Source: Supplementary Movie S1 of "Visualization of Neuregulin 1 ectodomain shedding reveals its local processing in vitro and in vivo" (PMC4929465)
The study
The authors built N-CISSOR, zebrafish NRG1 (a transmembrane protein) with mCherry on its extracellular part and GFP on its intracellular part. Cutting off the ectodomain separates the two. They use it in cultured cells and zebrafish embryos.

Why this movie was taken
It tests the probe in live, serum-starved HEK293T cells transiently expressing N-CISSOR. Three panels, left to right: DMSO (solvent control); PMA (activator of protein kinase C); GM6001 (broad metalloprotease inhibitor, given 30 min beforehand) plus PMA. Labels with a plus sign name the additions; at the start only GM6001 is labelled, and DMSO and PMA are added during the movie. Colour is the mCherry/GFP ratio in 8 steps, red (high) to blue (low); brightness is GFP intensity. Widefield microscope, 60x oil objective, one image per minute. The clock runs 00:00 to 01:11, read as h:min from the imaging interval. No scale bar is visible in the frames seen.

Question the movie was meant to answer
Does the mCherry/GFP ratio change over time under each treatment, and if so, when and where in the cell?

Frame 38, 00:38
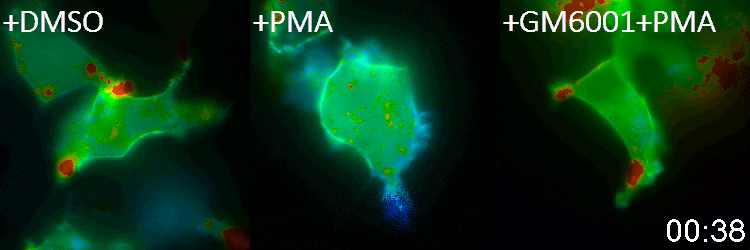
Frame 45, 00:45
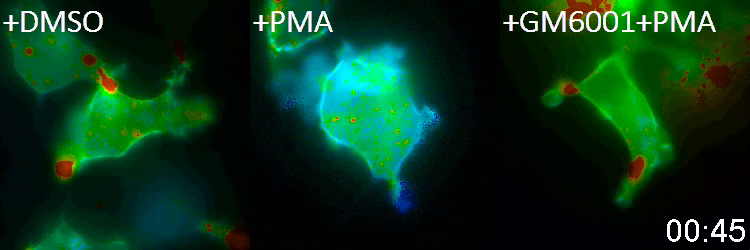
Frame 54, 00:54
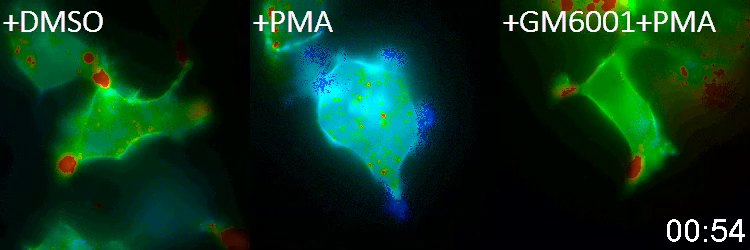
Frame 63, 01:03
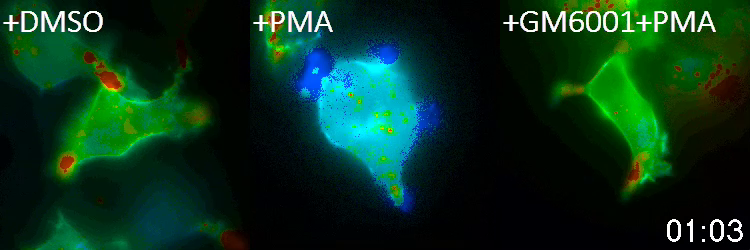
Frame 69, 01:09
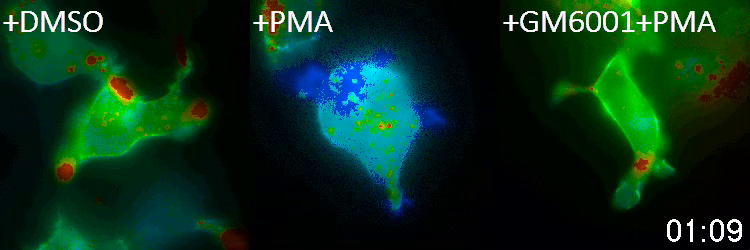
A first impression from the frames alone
The PMA-exposed neighbour's edge rises in ratio while the main PMA cell falls. Frames: up to about 00:31 the neighbour's visible edge is a dashed line at low ratio steps, lower than the main cell's edge. From about 00:35 it shifts to a higher step, and by 00:55-01:11 high-ratio patches show inside it. The notes say only that it shows no lasting fall. Established: NRG1 ectodomain can bind ErbB3/ErbB4 on nearby cells. Inference: two adjacent cells in the same PMA bath diverge. The neighbour may lack active protease or respond poorly to PKC, may export fresh intact probe, or may capture mCherry-tagged ectodomain shed by the main cell, whose lobes spread toward it at this time. GFP bleaching, as possible in the DMSO cell, or a shifting edge and focus could also raise the ratio.

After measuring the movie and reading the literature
Neighbour's red patches probably are old acidic vesicles
Beside a drug-treated cell that loses its red tag, one half-visible neighbour shows more red late on, but as discrete patches of a kind it already had before the drug (most likely acidic vesicles), while its outline shows no lasting rise.

The tests that would settle this cannot be run: the movie has no raw channels, no acid marker and no probe-free recipient cell, and the neighbour is one cell, half out of view and partly under a label. What follows is about that one cell.

The first reader saw its ratio rise while the PMA-treated main cell fell, and suggested among other causes capture of shed ectodomain. Late red is real. With one mask on all frames, red area averages 45 pixels before PMA, 3 at frames 29-38 and 196 at frames 67-71. Below the label, red appears in 0 of 47 frames up to frame 48 and in 20 of 23 later. This counts against a reading in which nothing changed.

But the red is in discrete patches, and such patches are there in 11 of 11 frames before PMA. They drift to the top border, vanish at frames 28-38, and when red returns it is at the top rows in 7 of 10 frames. Movement from off-screen fits; identity of the patches across the gap is not shown.

The outline shows no lasting rise. Away from patches, the free left edge goes from 0.223 through 0.257 to 0.229, under half a colour step, with few clean pixels at the peak. The edge facing the main cell falls, though overlapping blue lobes may cause this. The same method sees the main cell's membrane fall from 0.265 to 0.101.

Similar patches occur with metalloproteases inhibited and with the uncleavable mutant, so shed ectodomain is not needed to make them. The authors attribute such dots to endocytosed probe whose GFP is quenched by acid, from bafilomycin and Rab7 images, and find no mCherry cleavage fragments in lysates. mCherry's persistence in acid compartments is known. Late patches lie on the side away from the lobes in 73 of 74 detections, but that bias preceded PMA (25 to 7), so it is weak evidence against capture.

I put pre-existing kinds of acidic vesicles moving into view at about 70%, more vesicles made under PMA at 17%, and capture at 5%. Against my choice, no other panel shows a comparable gain in red area; that also counts against a general PMA effect. A weak PMA response may explain the flat left edge; Fig. 2d's wide spread allows it. This is mostly a known property of the probe, with one undescribed cell left over.

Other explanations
1. PMA-raised endocytosis or acidification makes more patches (about 17% as main cause, 30% as contributor). For: fourfold late visible gain. Against: no gain in red area in S3 WT or MUT cells under PMA or in the GM6001+PMA panel.
2. Capture of ectodomain shed by the main cell (about 5%). For: late timing, lobes spreading toward the cell, bioactive ectodomain (Fig. 1f). Against: patches precede PMA; 73 of 74 patch detections in frames 49-71 (repeat detections, not separate patches) are on the side away from the lobes; Supplementary Fig. S1c shows no mCherry cleavage fragment in lysates. Weakness: the far-side bias existed before PMA (25 left, 7 right) and the label hides a third of the near side, so location is a weak test. Decisive test (probe-free recipient cells) not run.
3. Focus, shape or stray light (about 5% as main cause; likely contributor to the small left-edge rise). For: the margin broadens and brightens.
4. GFP bleaching (about 2%). For: half-step rise with GFP loss in the DMSO cell (0.239 to 0.280, 0.57 to 0.49). Against: displayed GFP here does not fall.
5. Export of fresh intact probe (about 1%). Against: the patch-free left edge ends at baseline.
Separate question, why the left edge does not fall: weak PMA response of this cell, about 50%; n=1, coarse steps, one edge only, and the other edge reads as falling.

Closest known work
Nearest: PMC4929465 (opened; the source): same probe, cells and mCherry-only dots, explained by endocytosis and acid quenching; does not follow dots over time or describe this neighbour. PMC3931630 (opened, passages): mCherry resists acid quenching in lysosomes; different cargo. PMC9385206 (opened, passages): GFP is quenched and degraded in autolysosomes while RFP puncta persist; autophagy reporters. PMC3046143 (abstract only): PMA/PKC control of ADAM17 shedding of HB-EGF. Left as new: only an uncommented neighbour, n=1, with a late gain in visible patches and no lasting fall of one edge. Searches on transfer and on non-responders found nothing closer.

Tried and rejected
Whole-strip ratio as edge rise: rejected, mixes patches with membrane; excluding 4 px around hot spots removes most of it. Excluding only hot pixels still gave 0.309 at frame 61. Unequal masking before and after the label: withdrawn and replaced by one mask, which weakened my reading. Claim that one patch leaves and then descends: withdrawn, identity is lost at frames 28-38 and jumps of 12-40 px follow. Patch location as strong evidence against capture: downgraded, the bias precedes PMA. Contact-edge fall as shedding by the neighbour: not claimed, main-cell lobes overlap it. General PMA-driven rise of patches: not seen in S3 WT or MUT or GM6001+PMA.

